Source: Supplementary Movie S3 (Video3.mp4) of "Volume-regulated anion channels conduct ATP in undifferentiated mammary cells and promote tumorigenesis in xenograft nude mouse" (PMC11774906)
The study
The authors apply hypotonic stress to breast cell lines and primary mammary cells, image ATP outside the cells in real time, and test what affects its release.

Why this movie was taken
It shows MCF10A cells, a non-carcinogenic human breast epithelial line, without cholera toxin; a sister culture treated with the toxin was filmed separately. The stimulus is a 30% hypotonic solution (218 mosm, from 303 mosm); when it is added in the clip is not stated. The bath contains luciferin-luciferase, which emits light where ATP is present. Single panel: green appears to be the infrared-DIC image of the cells and red the ATP luminescence (the colours are not explained in the paper). Camera images were taken at 2 Hz, usually smoothed over six images. The printed clock runs from 00 to 600, probably seconds. No scale bar is visible.

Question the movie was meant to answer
Does ATP outside the cells change after hypotonic stress, and if so when, where and for how long?

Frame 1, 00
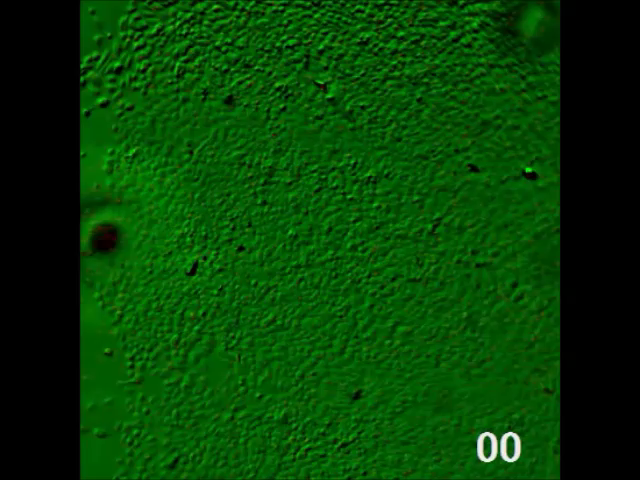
MCF10A cells, non-cancerous human mammary epithelial cells, form a crowded, nearly continuous sheet here, ending at a ragged margin with scattered cells beyond it on mostly bare substrate. Each cell holds millimolar ATP in its cytoplasm, while ecto-nucleotidases on epithelial surfaces normally keep ATP outside very low. When the bath is diluted, water enters and the cells swell, stretching the membrane and cortex. In other epithelia this opens ATP-permeable routes such as VRAC or other anion channels and connexin or pannexin hemichannels, or drives vesicle exocytosis; ATP can also leak from damaged cells. Released ATP can act on P2 receptors of the same cell and its neighbours, and so may aid volume recovery and carry a mechanical signal through the sheet. Luciferase in the bath consumes ATP and luciferin to emit light, so luminescence should reveal when and where ATP escapes, blurred by diffusion.

At clock 00 the sheet appears to be at rest: the luminescence consists only of sparse, faint specks, also present over the cell-poor area, which fits detector noise better than release from particular cells. Extracellular ATP is therefore below what this assay can resolve, although slow basal release balanced by breakdown remains possible. The frame cannot show whether the hypotonic solution has arrived; DIC relief alone gives no measure of swelling.

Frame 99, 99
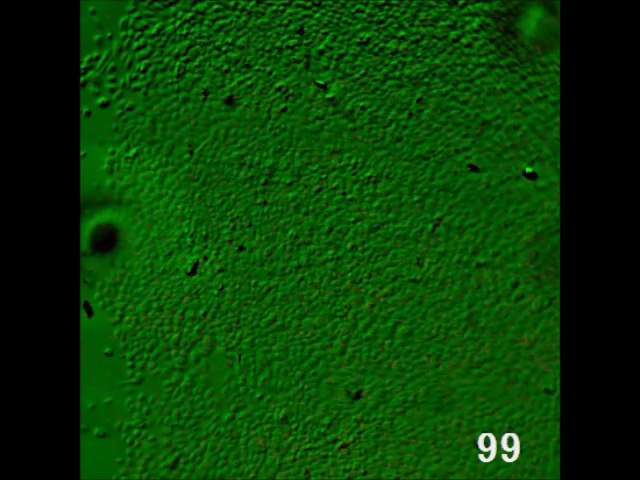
ATP has just begun to build up outside the cells, probably after the bath was exchanged. From about 30 to 66 loose particles shift, a shadow crosses, and a fragment slides over the sheet and comes to rest on the bare strip. The field is still until about 28. The same laboratory changes medium by capillary flow over about 30 s [PMC8401269], so the hypotonic solution may reach the cells near clock 30, although nothing in the movie labels it. Luminescence stays at background until about 75, is rising by 84, and by 99 forms a faint, grainy haze over the sheet while the cell-poor strip stays nearly dark.

That bias toward cells fits release better than detector noise. A delay of roughly 50 clock units would leave time for dilution, swelling and the opening of release routes. The haze is broad, with no bright point source and no attached cells visibly bursting, so many cells probably each leak a little ATP, which merges in the bath. Swelling-activated channels or exocytosis could be the route. DIC shows no clear swelling.

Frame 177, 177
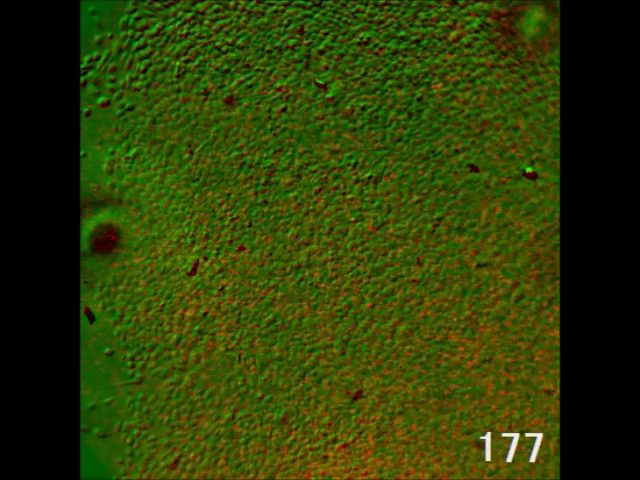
The MCF10A sheet is now releasing ATP much faster than ecto-nucleotidases and diffusion remove it. Luminescence climbs without a pause from 99, is more than three times as strong by 126 and about nine times by 177, where it is still rising as fast as at any earlier point. Release therefore lasts well over a minute rather than being one brief burst.

Mid-sheet and the far interior, away from the ragged margin, both brighten. The camera is probably more sensitive over the far interior, as the toxin-treated sister movie shows the same shading; allowing for that, mid-sheet ATP is already at least as high. The equally crowded upper sheet gains only a little over half as much as mid-sheet, and the cell-poor strip least, as expected if cells are the source. Cell density alone does not set the response. No sharp front crosses the sheet.

The toxin-treated cells instead show discrete bright bursts, so this assay could have displayed such bursts here. In MCF10A cells the slow, diffuse pattern depends on the VRAC subunit LRRC8A [PMC8401269], which makes VRAC the likeliest route, though this movie does not test it.

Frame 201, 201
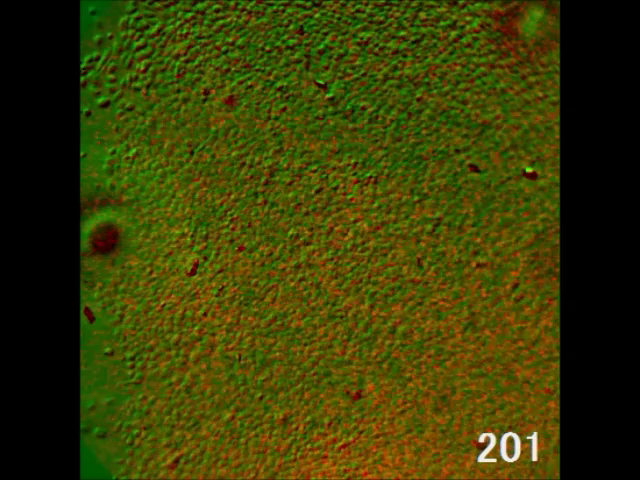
ATP outside the cells is still rising strongly: over these 24 clock units luminescence grows by nearly a third, only slightly slower than at 177. Release therefore continues to outpace breakdown and diffusion about 100 clock units after the first haze. Every area gains, including the crowded upper sheet, which stays weaker, and the cell-poor strip, which stays darkest.

Mid-sheet is pulling ahead of the cells to either side, and a diffuse brighter patch many cells wide is becoming recognisable just below the weaker upper cells. These mid-sheet cells probably release more strongly than their neighbours. Growth without a moving front fits many cells releasing ATP over a prolonged period while the nucleotide spreads and merges above them; light over the cell-poor strip is probably mostly ATP that has spread from the sheet.

Such persistence is easier to explain by channels held open during swelling, or by continuing exocytosis, than by one synchronous vesicle burst. The brightest grains change position from frame to frame, so they are probably photon noise rather than individual cells firing. The sheet stays intact, with no visible lysis.

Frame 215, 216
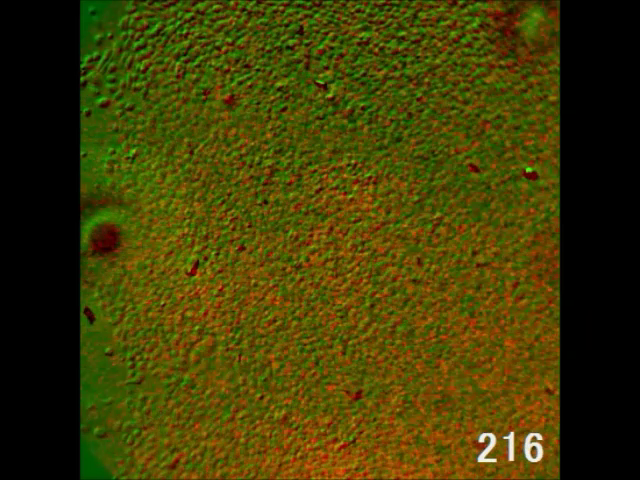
The MCF10A sheet is still adding ATP to the bath well faster than it is lost: luminescence gains about 12% over these 15 clock units, at roughly four-fifths of the fastest rate seen. Release and removal are not yet close to balance. All areas rise, the crowded upper sheet and cell-poor strip from lower levels.

The clearest local feature is the mid-sheet patch, just below the weaker upper cells, which has grown gradually out of the general haze and persists above the shifting grain. A second broad rise lies in mid-sheet toward the ragged margin. Allowing for the camera's lower sensitivity here, these are the areas richest in ATP.

They probably reflect cells that release more than their neighbours, perhaps because they swell differently or have more open release routes. Pooling of ATP carried by the bath is also possible. The patch neither sends out a front nor starts from a bright point, so it gives no sign of a relayed wave or of one cell lysing.

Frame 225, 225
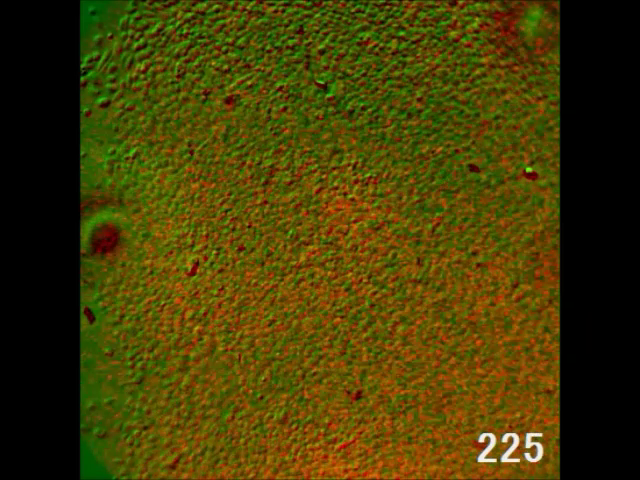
ATP is still accumulating over the MCF10A sheet: luminescence rises by about 7% in these 9 clock units, slower than at its fastest but far from balanced. The cells are therefore still releasing ATP faster than ecto-nucleotidases and diffusion carry it away.

The diffuse mid-sheet patch stays in place and becomes slightly more distinct from the cells on either side, with no front spreading from it. If the clock counts seconds, free ATP should diffuse roughly 100 micrometres in this time, several cell widths, so a single puff would be expected to blur. A patch that holds its position while gaining contrast is better explained by a group of cells that keeps releasing, probably through routes held open by swelling, although slow mixing in the bath could also help maintain it.

The crowded upper cells gain too but remain weaker, the cell-poor strip remains darkest, and no cells visibly lyse.

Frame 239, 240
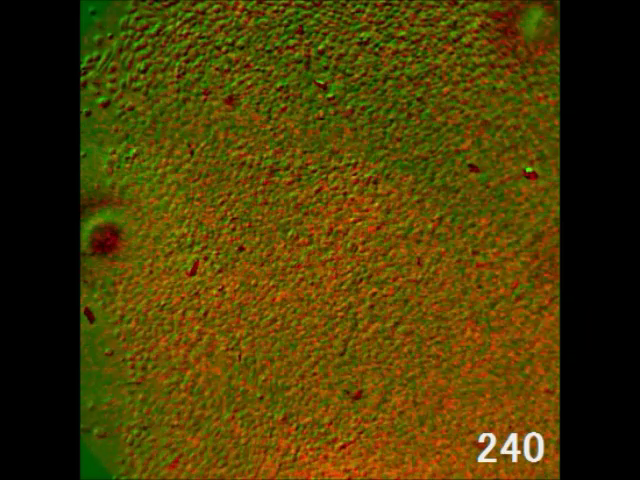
The MCF10A sheet still has a clear net gain of extracellular ATP, but the rise is slowing. Luminescence grows by about 8% over these 15 clock units, at roughly two-thirds of its fastest rate, and the gain includes mid-sheet, the far interior, the crowded upper sheet and the cell-poor strip. The mid-sheet patch stands out slightly more from the cells beside it, so its cells probably keep releasing more strongly than their neighbours.

Slowing does not require the cells to be shutting their release routes. Ecto-nucleotidases well below saturation degrade ATP faster as its concentration climbs, so even constant release would level off. Volume recovery, which in other epithelia closes swelling-activated channels over minutes, could also contribute, but DIC cannot show it here.

The upper sheet remains weaker and the cell-poor strip darkest. No cells visibly lyse, so sustained release from many intact cells remains the best explanation.

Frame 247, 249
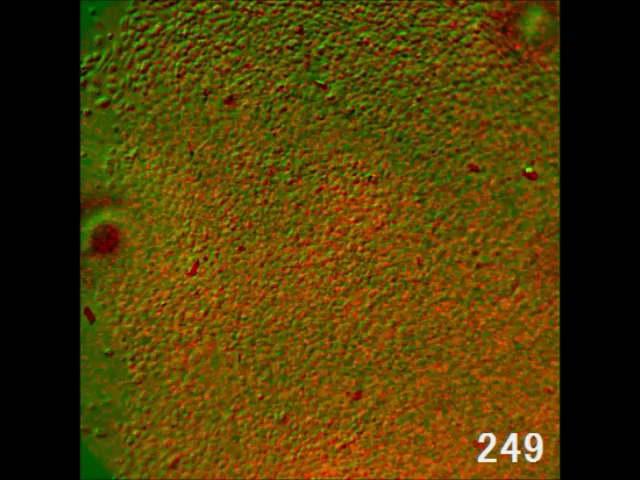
Extracellular ATP over the MCF10A sheet is still rising, now more slowly: luminescence gains about 4% in these 9 clock units, in every area of the sheet and over the cell-poor strip. Cells are therefore still releasing it faster than it is lost, about 150 clock units after the first haze.

The mid-sheet patch is at its most distinct so far, about a fifth brighter than the cells on either side, and has neither moved nor merged into its surroundings. A group of persistently stronger releasers remains the best explanation. The crowded upper cells are still weaker and the cell-poor strip darkest, which keeps the sheet as the likely source.

The slowing may not be wholly cellular: luciferase can be inhibited by its own reaction products, which would flatten the light even if ATP rose more quickly. No cells visibly lyse or detach, and DIC shows no measurable volume change.

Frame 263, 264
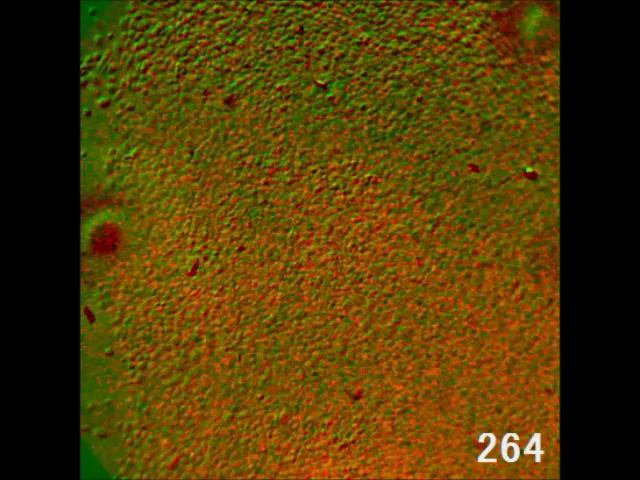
The MCF10A sheet keeps gaining extracellular ATP, though slowly: luminescence rises by about 5% across these 15 clock units. Mid-sheet is beginning to level off, including the bright patch, while the far interior, the crowded upper sheet and the cell-poor strip continue to climb. Local release and loss may therefore be approaching balance first where ATP is highest.

Two processes could do this. Ecto-nucleotidases degrade more ATP where more is present, and ATP diffuses sideways and upward from a peak into poorer fluid. The mid-sheet cells may also be easing their release, but the movie cannot separate this from faster loss. Wide-field luminescence probably sums light through some depth of bath, so ATP diffusing upward can stay in view and delay any visible fall.

The patch remains clearly brighter than its sides, the upper cells are still weaker, the cell-poor strip stays darkest, and no cells visibly lyse.

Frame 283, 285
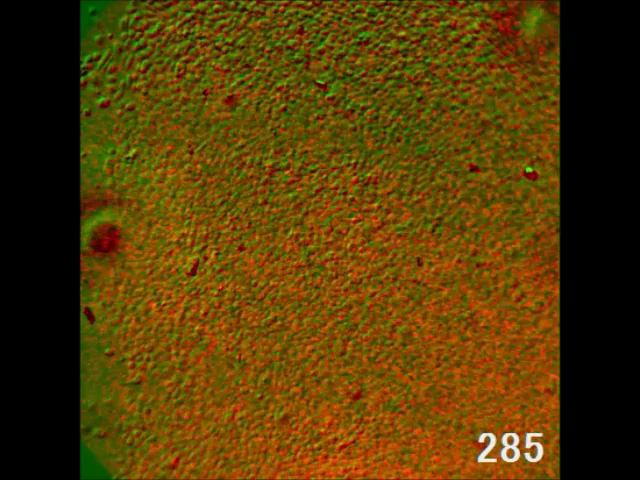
The MCF10A response is now dividing by region. Mid-sheet, including the bright patch, has stopped gaining ATP, while the far interior, the crowded upper sheet and the cell-poor strip are still rising. Over the whole field luminescence grows by only about 4% in these 21 clock units, and there is no dip at 285.

The patch also begins to lose contrast against the cells on either side, because those neighbours catch up rather than because it has clearly dimmed. ATP spreading from the richest part of the sheet into poorer fluid would produce this, as would earlier tapering of release by the mid-sheet cells or slower, longer release by the others. No edge of clearing crosses the sheet.

The upper cells still have roughly three-fifths of the mid-sheet ATP after allowing for uneven camera sensitivity, so they respond more weakly as well as reaching each level later. The cell-poor strip remains darkest, and no cells visibly lyse.

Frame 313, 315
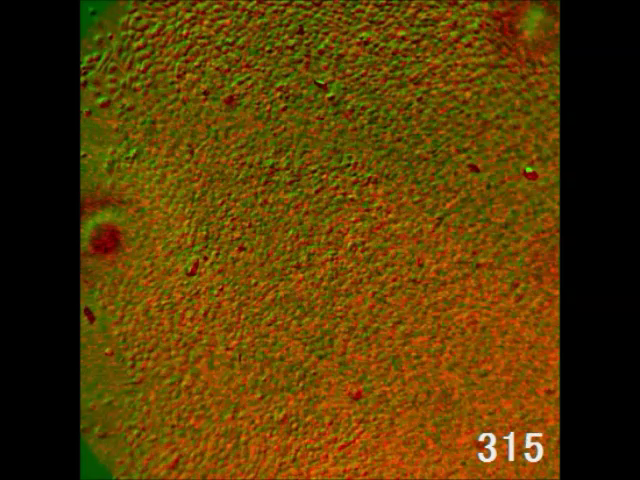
Total extracellular ATP over the MCF10A sheet is levelling off, gaining only about 2% in these 30 clock units, and it is now shifting between areas. Mid-sheet, the area richest in ATP after allowing for uneven camera sensitivity, has begun to fall slightly. The far interior still gains a little, and the crowded upper sheet gains more.

The cell-poor strip gains most in proportion, by more than a tenth both beside the lower margin and higher up, while staying dimmer than the sheet. With so few cells there, this fits ATP spreading outward by diffusion or slow mixing; weak release from the scattered cells is also possible. The patch loses contrast as its own ATP falls and its neighbours hold steady.

Release and loss are therefore nearly balanced over the field as a whole, more than 200 clock units after the first haze, but loss has overtaken supply in mid-sheet. Spreading from the peak, tapering release or breakdown could each contribute. No cells visibly lyse or detach.

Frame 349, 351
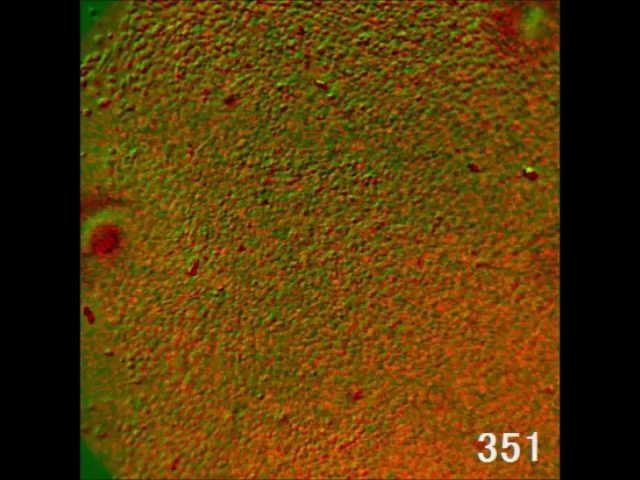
Removal of extracellular ATP now slightly overtakes release for the MCF10A sheet as a whole, although the loss is confined to part of it. Field-wide luminescence falls by about 2%. Mid-sheet loses several percent, steadily from the start of the interval, and by 351 the patch no longer exceeds the cells on either side. The far interior and crowded upper sheet hold level, and the cell-poor strip keeps the haze it had gained.

This is mainly an evening-out: ATP falls where it was highest and is maintained where it was lower. Diffusion or slow mixing from mid-sheet outward would do this, and so would earlier closure of swelling-activated routes, or depletion of releasable vesicles, in the mid-sheet cells. A uniform loss of luciferase activity cannot explain one area dimming while others hold.

The change is slow and has no sharp edge. The cells stay in place without visible lysis, and DIC shows neither swelling nor volume recovery.

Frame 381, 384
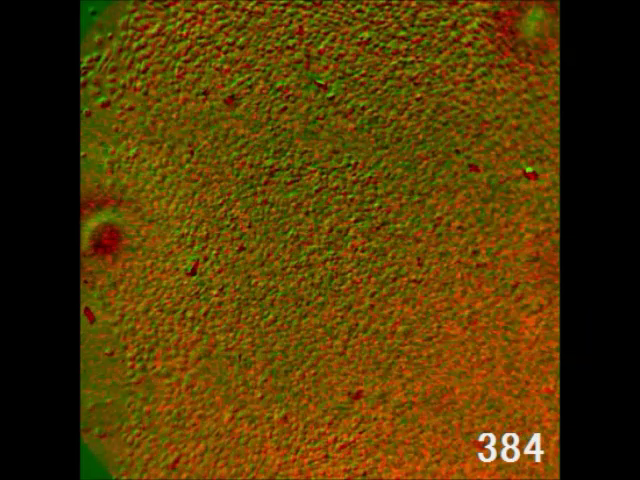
The MCF10A sheet is now losing extracellular ATP on balance, by about 3% over these 33 clock units, roughly a fifth as fast as it accumulated between 111 and 177. Mid-sheet falls by about 7%, and the far interior begins a smaller decline. The crowded upper sheet and the cell-poor strip hold level, and the strip is now as bright as the dimmest sheet cells just above mid-sheet.

Steady light over almost bare substrate, while ATP drains from mid-sheet, suggests that some of the lost ATP moves sideways as well as being degraded or diluted upward. The total still falls, so spreading within the field is not the whole explanation. Release is probably tapering, with ecto-nucleotidases working through ATP already spread in the bath; falling luciferase activity could contribute.

The far interior looks brightest, but the camera is probably more sensitive there, so this does not mark its cells as the longest releasers. The cells stay in place without visible lysis, so the fading is not explained by loss of the sheet.

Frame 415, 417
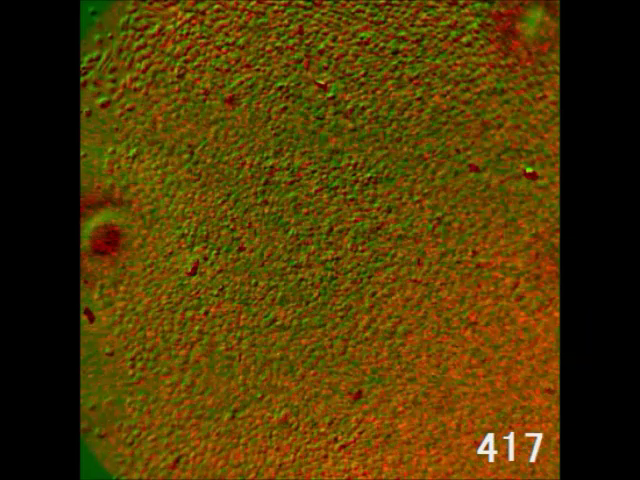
Extracellular ATP over the MCF10A sheet continues its slow net decline, by about 6% over these 33 clock units. The far interior falls steadily through the interval, and mid-sheet proportionally faster. The crowded upper sheet has begun to slip, while the cell-poor strip is almost unchanged. There is no sign of a second wave of release.

Allowing for uneven camera sensitivity, mid-sheet still holds slightly more ATP than the rest, but its lead has shrunk greatly. The sheet is thus losing ATP and its differences at the same time, as expected if strong local release has eased while diffusion and mixing spread what remains. A little continuing release cannot be excluded.

Losing ATP need not end signalling. In other epithelia, ecto-nucleotidases convert it to ADP and then to AMP and adenosine, which can act on P2Y and adenosine receptors but are invisible to luciferase. The cells remain in place without visible lysis.

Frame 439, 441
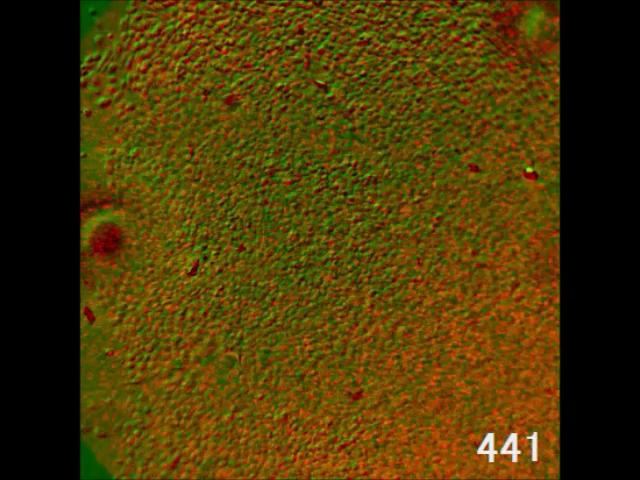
The MCF10A sheet continues to lose extracellular ATP slowly and steadily, by about 4% over these 24 clock units, with no renewed release. All areas now fall, the crowded upper sheet and cell-poor strip least. Mid-sheet has become visibly dimmer than the upper sheet, though most of that contrast probably comes from the camera's lower sensitivity in mid-sheet; the ATP itself is becoming more even.

Release is probably tapering because swelling-activated routes close or a vesicle pool runs down, rather than because the cells have exhausted their cytoplasmic ATP. In intestinal Caco-2 cells, a moderate hypotonic shock releases only a few percent of that store [PMC10337955]. The slow tail could equally be ATP awaiting hydrolysis by ecto-nucleotidases, or gradual loss of luciferase activity. The sheet stays in place without visible lysis, which fits a response that subsides in living cells, though DIC cannot show whether their volume has recovered.

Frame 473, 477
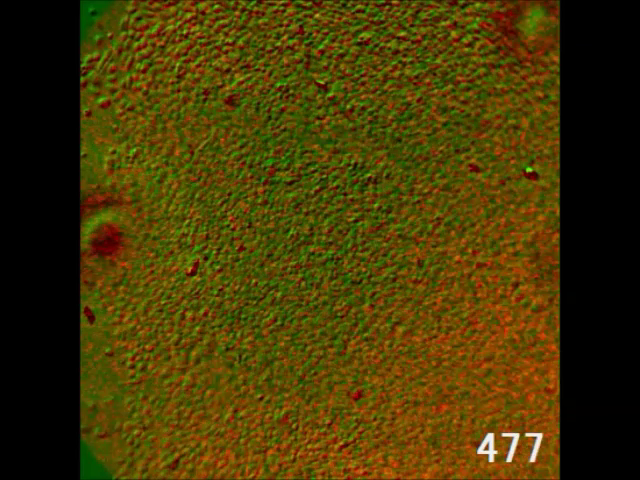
The MCF10A sheet continues to clear extracellular ATP faster than it supplies it: luminescence falls by about 7% over these 36 clock units, steadily from beginning to end. Mid-sheet again loses the largest fraction, while the far interior, crowded upper sheet and cell-poor strip lose somewhat less.

Because the strip now falls too, ATP is leaving the whole layer in view, by ecto-nucleotidase breakdown, dilution into the overlying bath or flow out of the field. Sideways diffusion probably still contributes, since the differences between areas keep shrinking once uneven camera sensitivity is allowed for. The bright zone over the far interior therefore does not show that its cells are still releasing most.

About 150 clock units into the decline, ATP is still well above the starting level, so clearance is much slower than the initial rise, perhaps because a little release persists. The cells remain in place without visible lysis.

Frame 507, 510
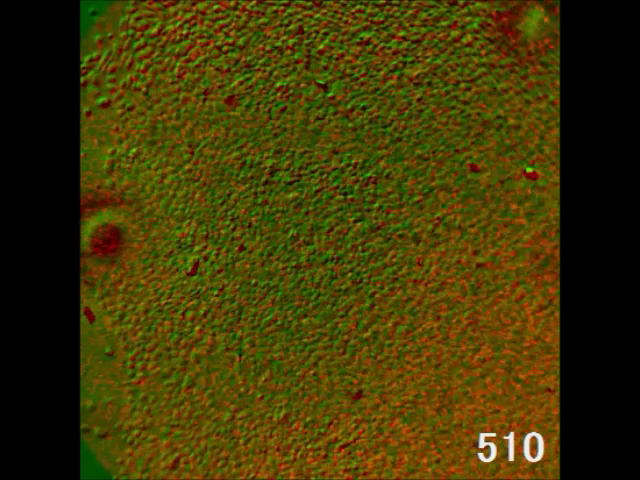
The MCF10A sheet is still losing extracellular ATP slowly, about 8% over these 33 clock units. Mid-sheet and the far interior now fade by similar fractions, the crowded upper sheet and cell-poor strip by somewhat less, and no area gains. The fall is continuous rather than stepwise.

Now that the regions fade nearly together, any remaining local release is probably small, although a weak leak spread across the sheet would not show. What remains looks like a shared, well-spread pool being drawn down by ecto-nucleotidases and dilution into the overlying bath. Ageing luciferase would also dim every area in proportion, so it is harder to exclude here than while the regions behaved differently.

Fading bulk light does not mean that signalling has stopped: ATP right at the membrane, where P2 receptors sit, may differ from what the camera sums through the bath. No cells visibly lyse, and no new hot spot suggests late damage.

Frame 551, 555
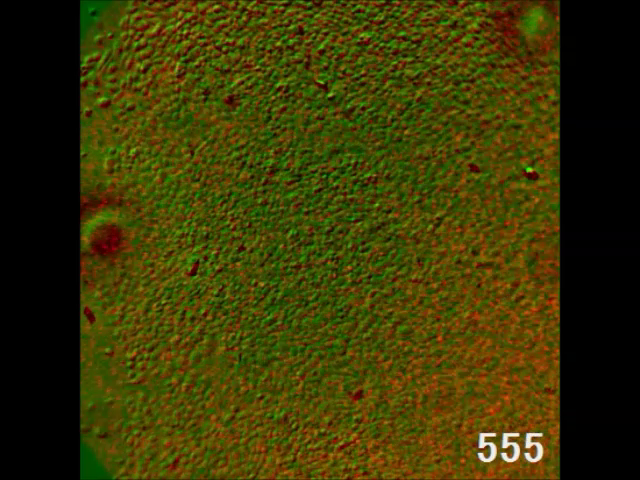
The MCF10A sheet continues to clear its extracellular ATP, by about 10% over these 45 clock units. Every area takes part: mid-sheet, the far interior, the crowded upper sheet and the cell-poor strip all dim by broadly similar fractions, without a clearing front. Mid-sheet now appears as a dim trough, but the toxin-treated sister movie shows the same trough over different cells, so it is probably camera shading rather than a group of silent cells.

Substantial ATP remains above the starting level about 450 clock units after the first haze, so this is a slow, minutes-long response if the clock counts seconds. With release fully stopped, such a long tail would imply weak ecto-nucleotidase activity or ATP stored in the deeper bath; with active nucleotidases, it would need a residual leak. Blocking release or nucleotidases during the tail could separate these, and a known ATP dose would check for ageing luciferase. The cells stay in place without visible lysis.

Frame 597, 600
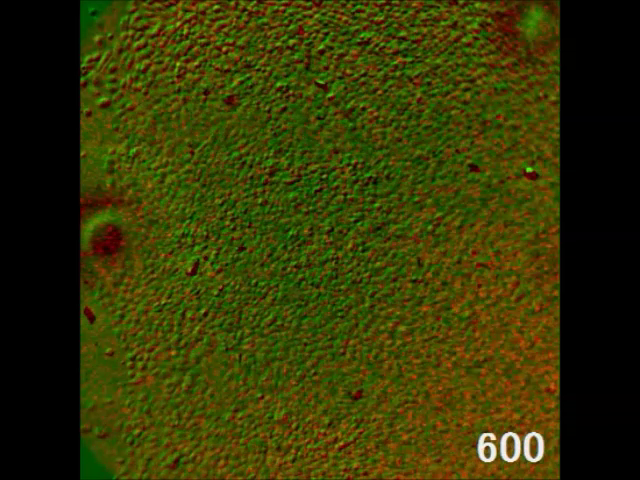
The MCF10A sheet ends the movie still clearing extracellular ATP, with roughly three-fifths of the peak signal remaining. Luminescence falls by about another 10% between 555 and 600, steadily and in every area, including the cell-poor strip, so ATP is not visibly collecting elsewhere in the field. Breakdown by ecto-nucleotidases, dilution into the overlying bath or waning luciferase activity would each fit this shared loss. Allowing for uneven camera sensitivity, ATP is now almost even across the sheet and only modestly lower over the strip.

Over the whole movie, ATP starts to rise at about 80, climbs fastest near 177, and peaks over the field at about 310 before falling slowly. Mid-sheet probably releases most and turns down first, near 265 to 285; the far interior and upper sheet hold until about 350, and the strip longer still. No cells visibly lyse. This best fits widespread release from living cells, strongest in mid-sheet, that tapers while ATP spreads and is removed. The movie does not identify the route.

